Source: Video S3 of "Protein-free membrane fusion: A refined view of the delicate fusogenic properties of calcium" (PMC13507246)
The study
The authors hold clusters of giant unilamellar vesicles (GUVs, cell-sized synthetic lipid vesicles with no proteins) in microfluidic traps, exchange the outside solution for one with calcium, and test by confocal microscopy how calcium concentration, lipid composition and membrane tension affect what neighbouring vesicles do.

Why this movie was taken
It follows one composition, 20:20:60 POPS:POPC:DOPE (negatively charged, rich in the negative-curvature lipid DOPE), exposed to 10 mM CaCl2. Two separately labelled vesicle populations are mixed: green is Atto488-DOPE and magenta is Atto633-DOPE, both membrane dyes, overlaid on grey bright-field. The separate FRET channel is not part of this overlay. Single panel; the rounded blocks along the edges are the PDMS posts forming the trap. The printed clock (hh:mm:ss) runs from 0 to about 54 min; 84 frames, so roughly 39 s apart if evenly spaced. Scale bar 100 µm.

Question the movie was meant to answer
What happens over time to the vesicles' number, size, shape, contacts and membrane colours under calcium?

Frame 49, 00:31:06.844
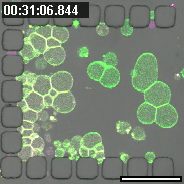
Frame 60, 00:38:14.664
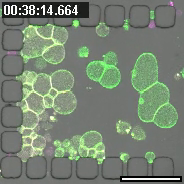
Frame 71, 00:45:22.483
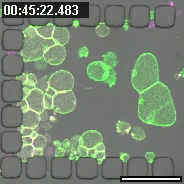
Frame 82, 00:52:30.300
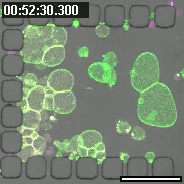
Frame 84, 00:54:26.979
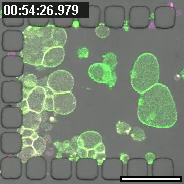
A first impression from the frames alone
The outer cleft is gone while a sheet of the old wall still spans the lumen, so fusion may have opened at the wall's edge. Seen: at 42:46 the two compartments meet at a wall with clear clefts. By 44:04 the joint outline is smooth and convex, yet a faint straight band still crosses the inside where the wall was. It then shortens to a clump over several minutes. Known: a pore opening in the middle of a wall should leave a waist until it reaches the perimeter. Opening along the vertex ring, as described for yeast vacuole fusion, instead frees the wall as an internal membrane sheet. Inference: these protein-free contacts may sometimes open at their rim, where three membranes meet and stress concentrates. That differs from the notes' picture of a widening pore sweeping the wall aside.

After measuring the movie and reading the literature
One vesicle merger left its shared wall inside
In one of three mergers in a chain of protein-free lipid vesicles, the outside smoothed within one 39-second frame while part of the old shared wall still crossed the inside, then faded towards one edge; the images cannot show where the opening began.

The decisive test cannot be run here: the material has no z-stack, no contents dye and no frames between 39-second steps. The site of the first opening therefore stays unknown.

Two lipid vesicles pressed together share a flat wall. A hole starting mid-wall should drain the wall into the outer surface as it widens. A tear at the edge, as in yeast vacuoles, could leave the wall inside. The first reader saw a faint band inside a freshly fused vesicle and suggested the edge route.

The observation holds, in one of three chain fusions. Between frames 67 and 68 both outer clefts, 4.5 pixels deep, disappear and solidity rises from 0.911 to 0.969. In the same frame a straight band lies close to the old wall at about 37% of its former signal, with none on parallel controls. It fades over ten minutes, first on the right; the middle is dim but not zero at the end. The clump at the lower left is present from the first fused frame, so the band does not simply turn into it.

The support for a wider pattern is thinner. By eye, all three chain fusions leave a bright patch at one end of the lost wall, but the numbers support only the second and third, and part of their rise is outer membrane filling an old cleft. At the first fusion total signal fell about 9%, which speaks against general retention. The one other fusing movie gives no clear band; the other two opened show no fusion in sampled frames.

The likely meaning is simple: residual wall membrane was left in one fused compartment. A plausible cause is surplus area, since two sealed vesicles own more membrane than their product needs; Fig. 6 marks both final compartments as sealed. That cause is inference.

The reader's argument for a rim opening does not decide. A pore starting anywhere that reached the perimeter within 39 seconds would also erase the waist. Images come from one plane through a 10x, NA 0.30 objective, so a crescent of wall above or below could project as such a line. One-sided collection hints at asymmetry, and simulations favour rim pores, but a wholly released wall should be free, and this remnant stays at an edge in the plane.

The authors do not discuss remnants in the text I read, though Fig. S10 shows this clump. Internal fragments after rim fusion are known in yeast vacuoles. What remains is one clear protein-free case, mechanism untested.

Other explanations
1) Rim (vertex-ring) opening that releases the wall. For: waist lost while wall membrane remains; one-sided clump; simulations favour rim pores. Against: a fully released wall should be a free fragment, yet the remnant stays at an edge in the plane; the band is clear in only 1 of 3 fusions. Untested: needs z-stack and faster frames. About 35% as opening site.
2) Pore starting away from the rim that widened almost fully within the 39 s gap, leaving a crescent above or below. For: 10x, NA 0.30 objective, axial resolution of order 10 um or worse (inference) for vesicles about 40 um across; a crescent out of plane would look like a faint line. The waist would also have gone, so the reader's test does not separate these. Against: the band first runs almost the whole chord. About 45% as opening site. (The remaining 20%: no ordinary pore, rivals 3 and 4, or other.)
3) Wall or groove intact above/below focus with no fusion. Against: both clefts vanish in the same frame, wall no longer bowed, band fades while the outline stays smooth. About 12%.
4) Third body or codec/brightness artefact. Against: lies close to the old wall, lasts many frames, controls flat, clump in the paper's still. About 5%.

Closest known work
Nearest opened: PMC6299085 (passages): yeast vacuoles fuse at the vertex ring and the encircled boundary is excised into the lumen, citing Wang 2002 (not opened). Same: wall membrane inside after the outline joins. Differs: SNARE-driven; remnant here stays at an edge in the plane. Left as new: one clear protein-free calcium case of a wall remnant, without a shown mechanism.
PMC11365115 (opened, passages): simulation/theory, pores preferentially at the hemifusion-diaphragm rim. Same: edge opening without protein. Differs: nanometre-scale model; no micrometre wall remnant in the passages read.
PMC5374201 (abstract opening only): arrested SNARE GUV hemifusion; nothing on the wall's fate in what was shown.
GUV electrofusion and protein-free diaphragm papers known from memory were not found in the open set, so earlier print of trapped contact-zone membrane in GUVs cannot be excluded.

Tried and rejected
First chord profile was off the band by about 5 px; replaced by a fitted line with parallel controls. Whole-chain solidity was diluted by the upper compartment; redone on the fused part. Patch-box sums do not establish F1 and are partly geometric in F2 and F3. mmc3 enlarged: clumps only, confounded by bursting. Left-wall internal sheets are by eye only and not counted. Full mass balance not attempted because out-of-focus lumen signal is about half the membrane signal.

